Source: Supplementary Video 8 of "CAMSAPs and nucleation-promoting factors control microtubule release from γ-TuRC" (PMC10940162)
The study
The authors rebuild microtubule nucleation from purified proteins on glass and ask how CAMSAP proteins, which recognise microtubule minus ends, interact with microtubules nucleated by the γ-tubulin ring complex. The preparation contains complete and incomplete rings, together called γ-TuC.

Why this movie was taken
It compares two CAMSAP family members in the same assay. There are no cells. Human γ-TuC (GCP3-GFP, yellow), purified from HEK293T cells, is fixed to the coverslip by an anti-GFP nanobody. Microtubules (cyan) grow from 25 µM porcine brain tubulin, about 2% labelled, with 80 mM KCl. Magenta is the CAMSAP: top panel, 40 nM mCherry-CAMSAP2; bottom panel, 5 nM SNAP-AF647-CAMSAP1. A white arrow marks a γ-TuC spot of interest in each panel. TIRF microscopy, 31 frames, 20 s apart, 10 min in all (clock printed). Scale bars 2 µm.

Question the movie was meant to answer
Does each CAMSAP associate with a microtubule at a γ-TuC, where, and what happens over time to the microtubule and its position relative to the γ-TuC spot?

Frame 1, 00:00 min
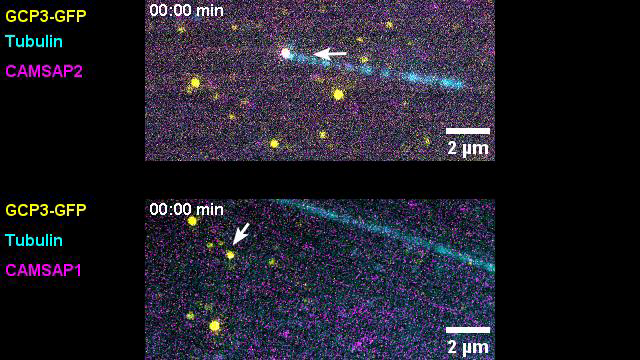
The γ-tubulin ring complex templates microtubules: its γ-tubulins bind αβ-tubulin and cap the minus end, while the plus end grows outward. CAMSAPs are known to recognise minus ends and, in the case of CAMSAP2, to stay on the lattice formed by slow minus-end growth. A fully capped minus end should hide their binding site, so the experiment asks whether either CAMSAP can reach a minus end still held by γ-TuC, and whether the microtubule then stays anchored or comes free. Because γ-TuC is tethered to the glass, its spot is a fixed reference for any minus-end movement.

With CAMSAP2, nucleation has already happened: a microtubule about 8 µm long runs from one γ-TuC, and GCP3-GFP, tubulin and CAMSAP2 signals appear to coincide at its base. CAMSAP2 has therefore probably bound at or very near the minus end, with no clear stretch along the lattice yet. The speckled lattice reflects the sparse tubulin labelling.

With CAMSAP1, the marked γ-TuC carries no visible microtubule and no distinct CAMSAP1 spot; a neighbouring microtubule passes by without touching it. Most other γ-TuCs in both assays are also bare, as expected if nucleation is rare or many rings are incomplete.

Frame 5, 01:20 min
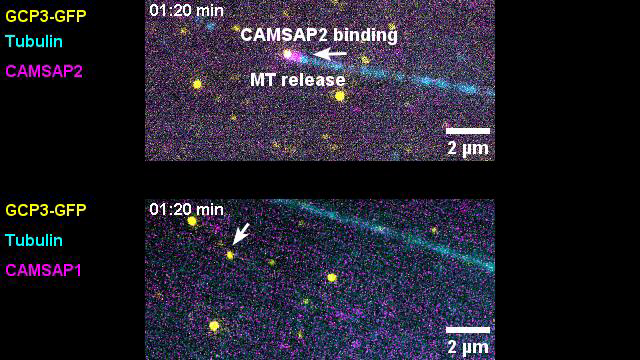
The CAMSAP2-bound minus end has come off its γ-TuC. By 00:20 a gap of about 0.7 µm separates the fixed GCP3-GFP spot from CAMSAP2, which stays on the minus end of the departing microtubule. The lattice speckles shift with it, so the whole polymer moved rather than CAMSAP2 sliding along it or the end shrinking. CAMSAP2 probably weakens the γ-tubulin contact, although one event cannot exclude spontaneous detachment.

CAMSAP2 closes most of the gap by 00:40 while the speckles hold almost still. The freed minus end has therefore probably added tubulin that CAMSAP2 decorated, although an end too sparsely labelled to see at 00:20 is possible. The microtubule then slips back by about 0.4 µm, so that at 01:00 CAMSAP2 reaches about 0.3 µm past γ-TuC on its far side, and slides forward again by 01:20. Overlap with γ-TuC in these frames need not mean re-capping. The plus end has meanwhile grown out of view.

The marked γ-TuC with CAMSAP1 still shows no clear microtubule or CAMSAP1 spot; a faint tubulin trace beside it is too weak to call nucleation.

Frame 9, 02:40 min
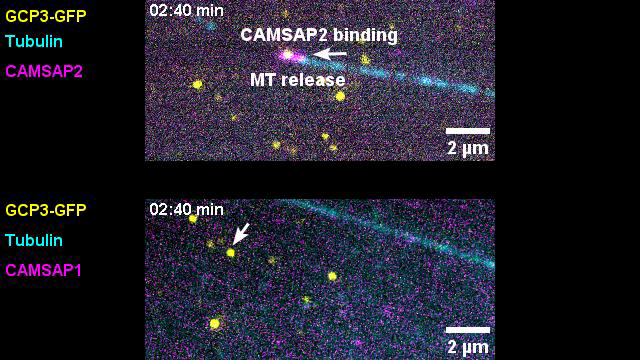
The freed minus end appears to be growing slowly, with CAMSAP2 coating the lattice it leaves behind. The CAMSAP2 stretch lengthens from roughly 0.8 to 1.2 µm, and by 02:40 it extends about 0.3 µm past the fixed γ-TuC, on the side away from the plus end. The tubulin speckles barely move over this time, so new polymer at the minus end explains the change better than the whole microtubule sliding back.

A minus end that passes its γ-TuC cannot still be capped by it, so the continuing overlap does not mean re-anchoring, which strengthens the case for release. The implied rate of about 0.3 µm/min fits the slow minus-end growth seen with CAMSAP2 in other reconstitutions, where it stays on the newly formed lattice. The extension past γ-TuC is clear only in the last frame, so the rate is approximate.

The marked γ-TuC with CAMSAP1 remains bare. The earlier faint tubulin trace did not develop into a microtubule, and the neighbouring microtubule's shaft gains no sustained CAMSAP1.

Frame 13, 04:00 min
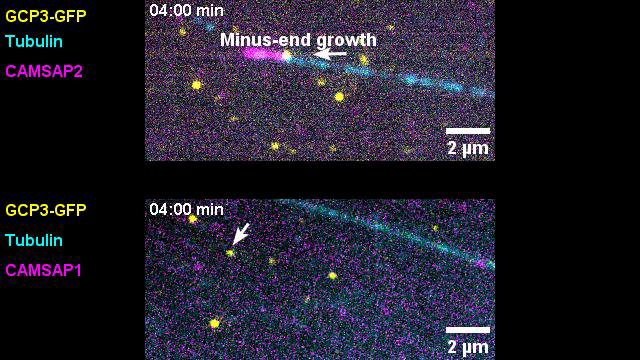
The free minus end is still growing under CAMSAP2, while the whole microtubule also slides in the minus-end direction. The CAMSAP2 tip now lies about 2 µm past the fixed γ-TuC, up from roughly 0.3–0.4 µm. The tubulin speckles have shifted the same way by about 0.7 µm, mostly before 03:20, so sliding accounts for nearly half of the advance.

New polymer probably supplies the rest, because the CAMSAP2 stretch itself lengthens from about 1.2 to 2 µm, or roughly 0.6 µm/min. The plus-end-side edge of the stretch moves back with the speckles and now sits at γ-TuC. This suggests that CAMSAP2 stays put on the lattice laid down since release instead of spreading onto older lattice, which remains largely undecorated. Microtubule lattice passing γ-TuC in this way confirms that the ring no longer caps this end.

The marked γ-TuC with CAMSAP1 still has no microtubule or stable CAMSAP1. Its GCP3-GFP signal is weaker, possibly from bleaching.

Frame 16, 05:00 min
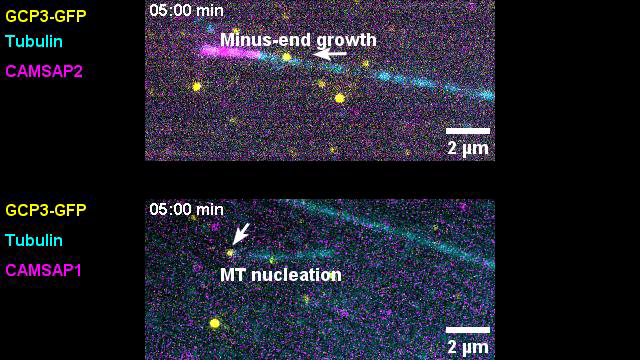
Γ-TuC in the CAMSAP1 assay has now nucleated a microtubule. A faint polymer about 2.5 µm long appears at 04:40 and is nearly 5 µm long at 05:00, extending away from the ring as expected for plus-end growth behind a capped minus end. At that pace nucleation would have begun around 04:20, when tubulin signal at the ring may rise slightly although no shaft shows. Apparent lengths are rough because a free tip can swing out of the TIRF field. CAMSAP1 is clear on the ring in that same 04:20 frame, then falls to a weak signal at 04:40–05:00. It may have briefly reached the minus end of a first short stub, or landed on the ring by chance; one frame cannot tell. There is no sign of release yet.

The CAMSAP2-bound minus end keeps growing while its microtubule slides the same way. Its tip advances from 2 to nearly 4 µm past γ-TuC; the lattice speckles and the inner edge of CAMSAP2 both shift about 1.2 µm. The stretch itself lengthens to about 2.7 µm, again roughly 0.7 µm/min, which supports CAMSAP2 being retained on newly formed lattice.

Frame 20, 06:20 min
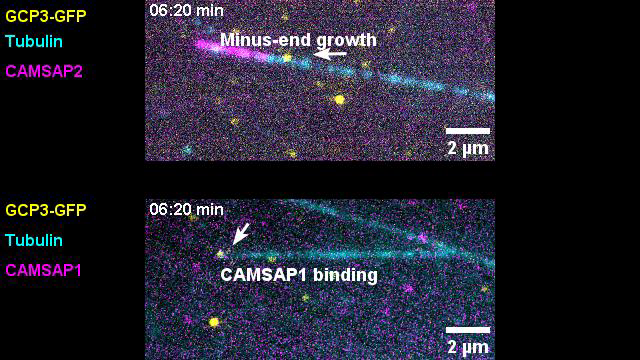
Γ-TuC in the CAMSAP1 assay keeps its new microtubule growing at the plus end, at roughly 4–5 µm/min, until by 06:20 the tip meets the neighbouring microtubule about 10.5 µm out. CAMSAP1 is not detected on the ring at 05:20, is faint at 05:40, strong at 06:00 and weaker at 06:20, so it seems to come and go rather than load steadily. In the step to 06:00 the minus end, the lattice speckles and GCP3-GFP all shift nearly 0.4 µm away from the plus end while other rings stay put, with about 0.1 µm more by 06:20. The whole microtubule has therefore slid and taken the ring with it, probably against a compliant tether. The plus end was still about half a micron from the neighbour at 06:00, so pushing on that obstacle probably did not start the slide. CAMSAP1 and GCP3-GFP show no clear separation yet. CAMSAP1 also appears on the neighbouring microtubule at 06:00, before the new plus end reaches it, and persists.

The CAMSAP2-bound minus end grows even as its microtubule slides back. Lattice speckles and CAMSAP2's inner edge retreat 0.4–0.5 µm toward the plus end, yet the tip advances slightly. The stretch therefore lengthens to about 3.5 µm, which sliding cannot explain, and labelled tubulin visible within it supports new lattice.

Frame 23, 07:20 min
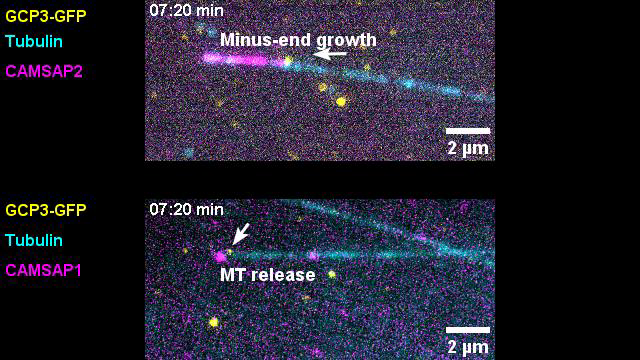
CAMSAP1 now holds a minus end that has come off its γ-TuC. CAMSAP1 is barely detectable at 06:40, although displaced GCP3-GFP is still there, and overlaps it again at 07:00. By 07:20 a much brighter CAMSAP1 spot sits about 0.4 µm from GCP3-GFP, on the side away from the plus end. The lattice speckles have not moved since 06:20, nor has a second CAMSAP1 spot that appeared on the shaft at 07:00; instead GCP3-GFP is back near its original site. The earlier shared shift therefore probably stretched the ring's attachment, which recoiled when the minus-end contact broke, although the displaced signal could have faded while a different GCP3-GFP particle stayed behind. Stronger CAMSAP1 fits better access to an uncapped end. Whether CAMSAP1 weakened the cap, or the microtubule's earlier slide strained it, is unresolved.

CAMSAP2's minus end keeps growing. Lattice speckles slide roughly 0.7 µm toward the plus end, but the tip retreats only about 0.3 µm, so the CAMSAP2 stretch lengthens to nearly 4 µm. The free end also swings sideways.

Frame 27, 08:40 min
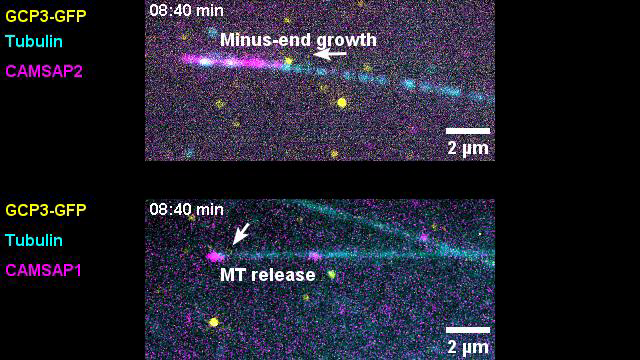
CAMSAP2's free minus end gives its clearest sign of growth yet. The tubulin speckles on the bare shaft wobble by up to about 0.4 µm but end where they started, while the tip advances about 0.9 µm, mostly after 08:00. A bright tubulin speckle near the tip at 08:00 has about 1 µm of CAMSAP2-coated lattice beyond it by 08:40. Subunits must therefore have been added at the end, at roughly 0.7 µm/min on average. The coat reaches nearly 5 µm and its inner edge stays near γ-TuC, as expected if CAMSAP2 is held on lattice built since release.

CAMSAP1 remains at the released end without building such a coat. Its spot dims around 08:00–08:20, then at 08:40 is bright again and roughly 0.3 µm farther from γ-TuC, with tubulin just behind it. The tubulin speckles along this microtubule shift by less than 0.1 µm, so the end has probably advanced by slow growth rather than sliding, with CAMSAP1 at the tip, its known behaviour elsewhere. The gain is small and clearest in the last frame. The marked GCP3-GFP is seen at 08:00 but is barely detectable at 08:20–08:40, through bleaching, loss or flicker.

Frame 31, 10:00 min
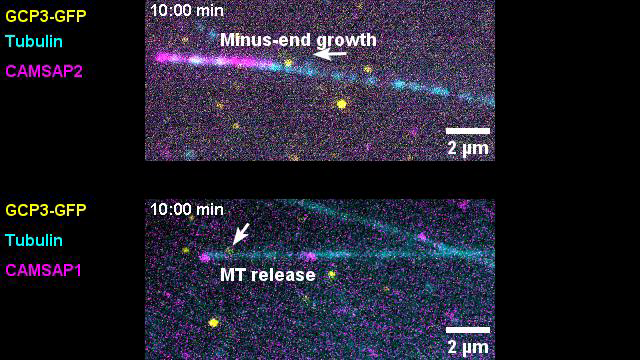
CAMSAP2's free minus end keeps elongating. Between 09:20 and 09:40 the lattice speckles hold still while the tip advances about 0.3 µm. Over the whole interval the tip advances about 1.2 µm, to roughly 6 µm past γ-TuC, of which 0.4–0.5 µm is sliding. CAMSAP2-coated lattice beyond the bright speckle near the tip grows from about 1 to 1.8 µm, roughly 0.55 µm/min. The coat's inner edge rides with the speckles, as expected if CAMSAP2 stays on the new lattice.

CAMSAP1 tracks a minus end that is now clearly growing. Its end signal is elongated at 09:00–09:20, then compacts at the tip, about 1.1 µm beyond γ-TuC, with bare tubulin lattice behind it. The tip advances about 0.4 µm over the interval, roughly 0.3 µm/min, while the tubulin speckles along the same microtubule shift by no more than 0.1 µm, so sliding cannot account for most of the advance.

The marked GCP3-GFP reappears at its original site, clearest at 09:20, so the ring was not lost. Both CAMSAPs thus accompany released minus ends; whether they cause release needs CAMSAP-free controls.

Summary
Γ-TuC nucleates a microtubule and holds its minus end while the plus end grows. A CAMSAP recognises the minus end and accompanies it once it leaves the ring. In the CAMSAP2 assay the microtubule already carries CAMSAP2 at its γ-TuC at 00:00, and a gap opens by 00:20. The freed minus end then elongates. Despite back-and-forth sliding, the CAMSAP2 stretch lengthens from about 0.8 µm at 01:20 to more than 5 µm at 10:00, roughly 0.5 µm/min, and the tip ends about 6 µm beyond γ-TuC. CAMSAP2 is apparently retained on lattice built since release, leaving older lattice mostly bare.

In the CAMSAP1 assay CAMSAP1 flashes on the ring at 04:20, and a microtubule is visible from 04:40. CAMSAP1 is strong at the base again at 06:00, as the whole microtubule and GCP3-GFP shift nearly 0.4 µm, and its signal comes and goes until 07:00. By 07:20 bright CAMSAP1 and GCP3-GFP are separate. CAMSAP1 then stays at the tip without a lasting coat while the minus end grows slowly, to about 1.1 µm from γ-TuC at 10:00.

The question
The movie answers the question largely. Both CAMSAPs associate with the γ-TuC-held minus end and are on it as it leaves. CAMSAP2 overlaps γ-TuC at 00:00, separates by 00:20 and coats the growing minus end through 10:00; its tip outruns the lattice speckles (08:00–08:40, 09:20–09:40). For CAMSAP1, a microtubule appears at 04:40, strong CAMSAP1 coincides with a slide of the microtubule at 06:00, and release shows at 07:20. Its tip then advances about 0.7 µm, mainly after 08:00 and at roughly 0.3 µm/min, while the lattice speckles shift by no more than about 0.1 µm, so this minus end also grows. Order of CAMSAP arrival is unclear: CAMSAP2's precedes the movie, and CAMSAP1 is seen once before the shaft is visible. One event per protein, different concentrations and no CAMSAP-free control mean that the movie does not show that either protein causes release. Elsewhere γ-TuRC stays on microtubules it nucleated for tens of minutes (PMC9930161), which makes release within minutes suggestive. Another movie from this study shows both proteins binding without release, so binding alone is not sufficient.

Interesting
First, strain may assist release. In the CAMSAP1 assay the lattice, minus end and GCP3-GFP shifted together by 06:00, about 1.3 minutes before separation, and GCP3-GFP then reappeared near its original site. The plus end was still about half a micron from the neighbouring microtubule, so contact there probably did not start the shift. The CAMSAP2 microtubule also slid axially without added motors. Thermal motion or flow could drive both, but I am unsure. Optical trapping, with and without CAMSAP, would test this.

Second, CAMSAP1 forms spots away from the observed minus end, on the neighbouring microtubule from 06:00, before the new plus end reaches it, and on the new shaft from 07:00. These could mark lattice defects, aggregates or minus ends of overlapping microtubules. The spots are clear but their cause is unknown. Induced lattice damage, or single-molecule imaging with electron microscopy, could distinguish these.

Third, the CAMSAP2 coat looks uneven at 07:20 and 10:00, perhaps because growth rate or CAMSAP2 exchange varied. Confidence is low because overlapping tubulin signal affects its appearance. Separate-channel kymographs and photobleaching recovery would test this.

